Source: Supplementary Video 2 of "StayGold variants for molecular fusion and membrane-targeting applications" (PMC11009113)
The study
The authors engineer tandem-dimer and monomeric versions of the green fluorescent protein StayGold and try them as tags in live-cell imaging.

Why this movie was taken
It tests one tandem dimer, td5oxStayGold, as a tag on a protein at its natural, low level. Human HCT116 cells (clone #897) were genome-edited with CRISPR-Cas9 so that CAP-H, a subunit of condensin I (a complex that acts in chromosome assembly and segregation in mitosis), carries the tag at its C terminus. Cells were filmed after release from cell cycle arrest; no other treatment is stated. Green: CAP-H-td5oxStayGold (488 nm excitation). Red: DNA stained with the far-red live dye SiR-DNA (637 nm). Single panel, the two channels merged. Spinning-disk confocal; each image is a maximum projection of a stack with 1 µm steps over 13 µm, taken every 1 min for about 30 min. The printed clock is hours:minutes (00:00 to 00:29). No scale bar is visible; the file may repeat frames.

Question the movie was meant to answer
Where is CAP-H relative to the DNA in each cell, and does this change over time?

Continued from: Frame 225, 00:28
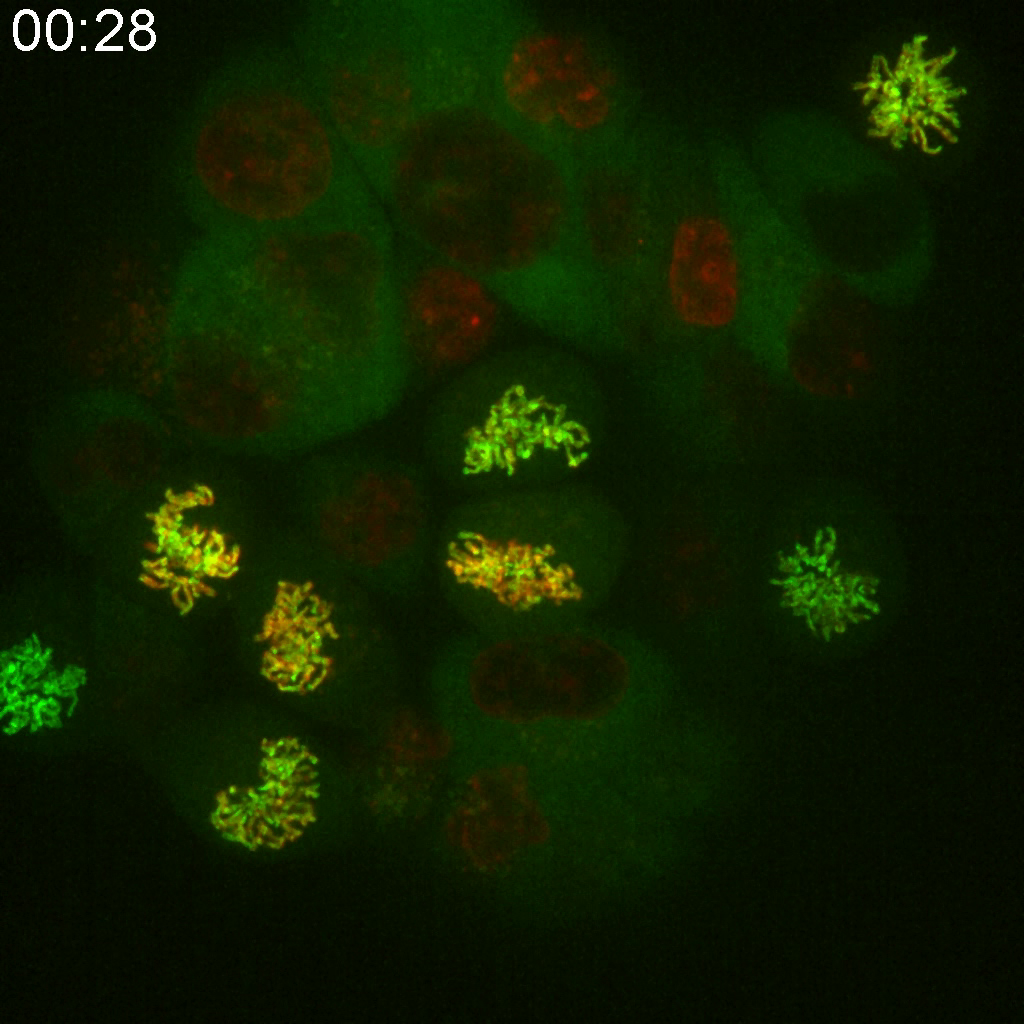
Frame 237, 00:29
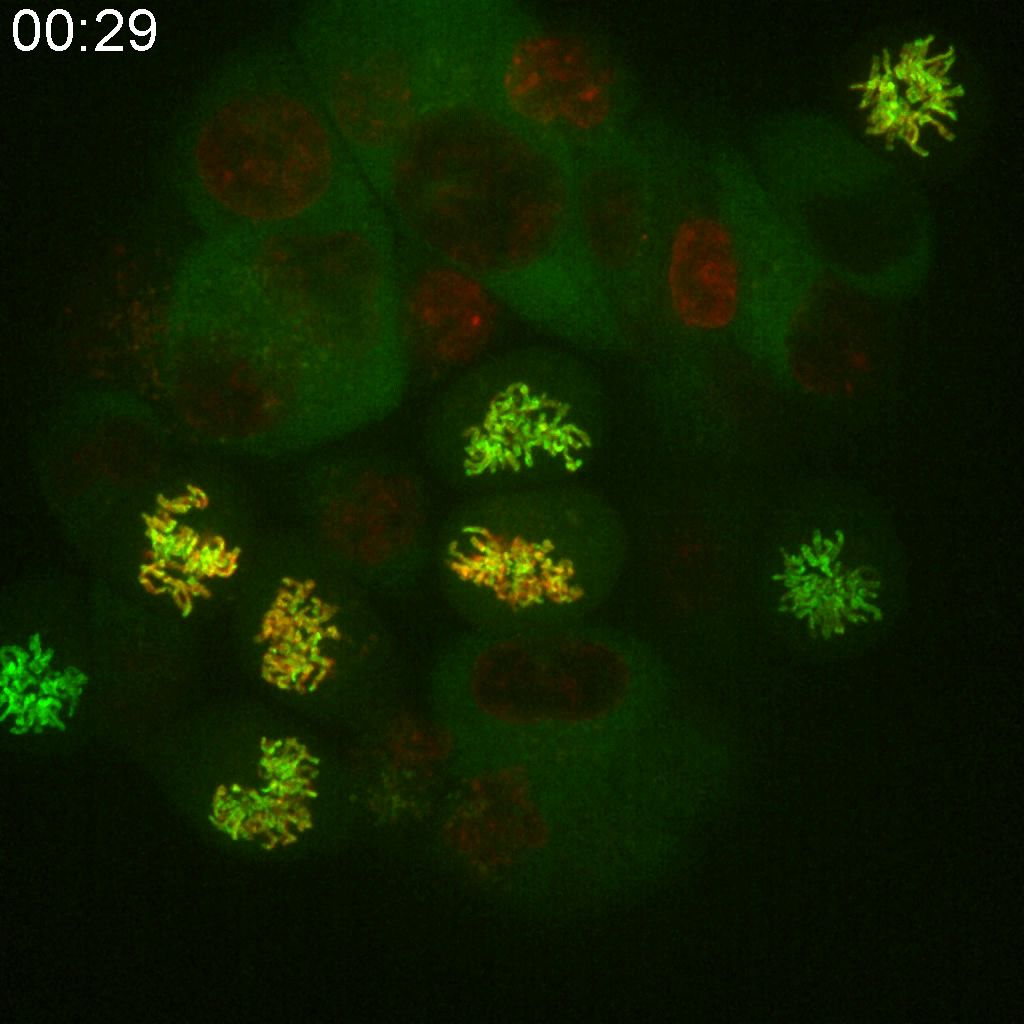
Condensin I stays bound while chromosomes keep moving in prometaphase, and this last minute brings only small rearrangements. In the lower-left interior cell the notch deepens until the mass is almost L-shaped. In the lower central cell, one arm extends further from the end of the mass. CAP-H lines travel with the chromosomes in both cells, so spindle forces probably act on chromosomes that condensin I is already stiffening. The upper-right rosette looks slightly more open at its centre, which fits chromosomes ringing the spindle axis, although one minute's change is weak evidence.

The movie ends with eight cells carrying CAP-H on DNA above a cytoplasm dimmed to roughly half its starting level, while unloaded nuclei still look CAP-H-poor. Natural-level CAP-H therefore moves from cytoplasm onto chromosome arms, in lines expected of chromatid axes, on each cell's own schedule. The upper-right cell shows no sister separation about 28 minutes after loading began, although a view down the spindle axis could hide its very start, so CAP-H behaviour in anaphase and its release remain untested here.

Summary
HCT116 cells keep condensin I and DNA apart until mitosis. At 00:00 CAP-H fills the cytoplasm and is low in most nuclei, even where DNA is already clumped; only the upper-right cell already shows a reduced deficit and faint lines. CAP-H then moves onto DNA one cell at a time. In the seven cells whose entry is fully seen, the nucleus first fills with diffuse CAP-H, and spots on the DNA follow about three minutes later. This fits an envelope that leaks before it breaks down, as reported in other vertebrate cells [PMC8823707], although no envelope marker confirms it. CAP-H threads or spots appear in the upper-right cell at about 00:01 to 00:02, the left-hand cell from 00:05, the lower-left edge cell from 00:12 and the right-hand cell from 00:14. The upper central cell and the one beside the left-hand cell follow at 00:15 to 00:16, the lower central cell at 00:18 and the lower-left interior cell at 00:20 to 00:21.

In each, CAP-H sharpens from spots into lines along chromosomes while the cytoplasm dims, so an existing pool relocates. This fits condensin I concentrating on chromatid axes, where other work places it and models it forming loops [PMC6028534]. Within minutes the nucleus-shaped masses become arches, notched arrays or rosettes, probably through spindle forces. No cell visibly separates its sisters by 00:29.

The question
CAP-H's location depends on each cell's mitotic stage. In unloaded cells it is cytoplasmic and largely excluded from DNA throughout. In eight cells it moves onto DNA and stays there to the end. The movie answers this clearly for mitotic entry: at 00:00 at most the upper-right cell is starting to load; by 00:08 two have loaded; by 00:16 loading is under way in six; by 00:24 all eight carry CAP-H; and at 00:29 it remains along their chromosomes. Many unloaded neighbours serve as internal controls, since they largely keep their cytoplasmic signal. Those between the central pair and the right-hand cell do not: they fade in CAP-H and DNA dye together without gaining CAP-H lines, probably through changes in cell height or overlap. Overall the answer is partial, because anaphase, CAP-H release and return to the cytoplasm are not seen. Projection also limits how firmly low nuclear CAP-H can be called absent.

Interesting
Loaded cells lose roughly 35 to 55 percent of their cytoplasmic CAP-H signal, and the upper-right cytoplasm levels off by about 00:06 while its chromosomes go on brightening for several minutes. The free pool could be small relative to available DNA sites, but the remaining signal argues against exhaustion, and in HeLa cells more than 60 percent of condensin I stays cytoplasmic in metaphase, with a second wave binding in anaphase [PMC6028534]. Cell rounding could also change the apparent dimming. Calibrated 3D measurement of bound and free CAP-H, with FRAP and altered CAP-H dosage, would test it.

The two central neighbours share high starting CAP-H and load about two minutes apart. They may be sisters with inherited cell-cycle timing. Confidence is low, since arrest release also synchronises cells. Lineage tracking through the previous division, compared with unrelated neighbours, would test this.

A large upper-left cell appears to hold two nuclei in one CAP-H-rich cytoplasm, and both stay unloaded. It could be tetraploid after failed cytokinesis, with CAP-H scaling to size. Confidence is moderate for two nuclei, low for the cause. A membrane marker, DNA content and longer imaging would show whether both nuclei load together.

